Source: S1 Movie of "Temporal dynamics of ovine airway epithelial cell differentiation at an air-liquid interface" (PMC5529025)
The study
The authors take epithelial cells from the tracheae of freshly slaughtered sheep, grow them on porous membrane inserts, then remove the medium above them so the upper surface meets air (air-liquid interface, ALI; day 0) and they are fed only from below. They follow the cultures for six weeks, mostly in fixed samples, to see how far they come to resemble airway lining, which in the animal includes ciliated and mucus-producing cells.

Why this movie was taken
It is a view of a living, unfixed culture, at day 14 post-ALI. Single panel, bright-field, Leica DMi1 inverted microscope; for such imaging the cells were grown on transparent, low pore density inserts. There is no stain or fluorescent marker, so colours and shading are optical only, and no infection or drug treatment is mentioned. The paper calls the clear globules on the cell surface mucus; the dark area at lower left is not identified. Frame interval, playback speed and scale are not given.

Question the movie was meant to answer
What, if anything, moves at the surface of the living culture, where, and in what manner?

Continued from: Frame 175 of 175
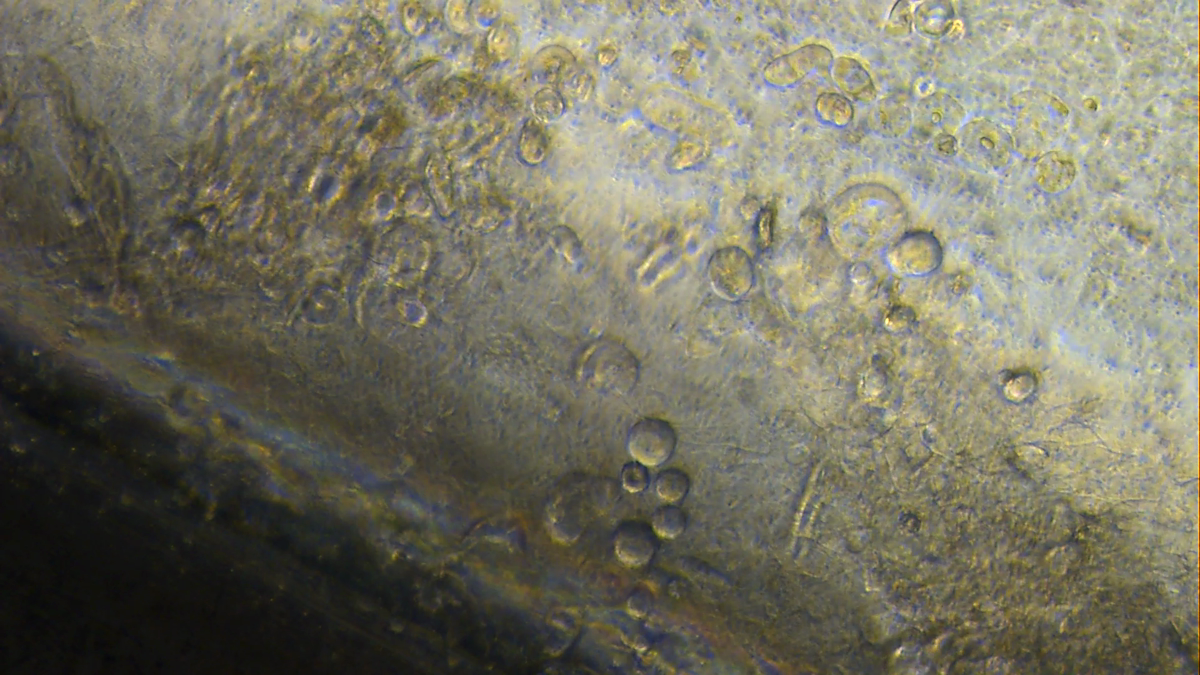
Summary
In airway epithelium, secretory cells release mucins that swell into gel, and dynein-driven cilia move the surface fluid. In this unstained culture, neither secretion nor individual cilia could be seen, only their possible effects.

Most globules stayed attached, with no drift of the field, while loose material turned or travelled. A lone grainy globule far from the dark edge spun counterclockwise in place and showed its starting face again near frames 83 and 159: two complete turns, about 75 to 80 frames each. The thread beside the tight globule cluster turned the same way without a break, about 170° by frame 169. The body above that cluster was slender in frame 1, broad by 62, nearly edge-on around 85–106 and broad again by 159, with an internal rim crossing its face, so it probably rolled.

Beyond the folded strand, two bodies travelled one after the other along the same curved route, entering near frames 91 and 130. Rounded masses also moved along the margin beside the coarse patch beyond the thread (62–100 and 159–175). Late on, the three-globule group further into the sheet began to shift.

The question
The movie answers this largely. Loose objects rotate in place in several parts of the sheet, one through two full cycles, and others travel on curved paths at two margins of the view. Attached globules, including the tight cluster, keep their places.

The granular patch near the folded strand, the surface around the larger globules and a few isolated globules also flicker rhythmically, mostly every 2 to 2.5 frames, with periods that differ from patch to patch. The tight cluster and the smooth sheet beside it do not. A camera or lamp artefact should not be so local, so beating cilia are the best explanation. Single cilia, stroke direction and organised transport of attached mucus are not shown, and passive flow could contribute to the slow movements. Without a frame interval or scale, speeds and true beat frequency cannot be given; the rhythm lies near the sampling limit and may be an alias of a faster beat.

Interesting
1. Neighbouring objects turn differently: the body above the cluster almost paused when edge-on, while the thread beside it kept an even pace. A flattened particle in steady shear would do this; a tether could too. I am fairly sure of the contrast, but not of its cause. Tracer beads around both objects would map the flow.

2. Two bodies took the same curved route beyond the folded strand, so a lasting eddy is likely. In human bronchial cultures, circular patterns of ciliary beating drive swirls from about ten micrometres to millimetres (PMC5799192). A wider field, tracers, later tubulin staining of the same spot and reversible dynein inhibition would test whether cilia do so here.

3. The spinning globule could be turned by cilia below it or by its own. Healthy nasal ciliated spheroids can spin on their own axis (PMC5364668), but this object is not identified. High-speed, high-magnification imaging could look for attached cilia and measure the true beat of the flickering patches.

4. Globules stay fixed close to turning objects. Mucus may be tethered to cells, or driving forces may be very local. Gentle washing or a mucolytic, with bead tracking before and after, would separate these, and mucin staining would show which globules are mucus.

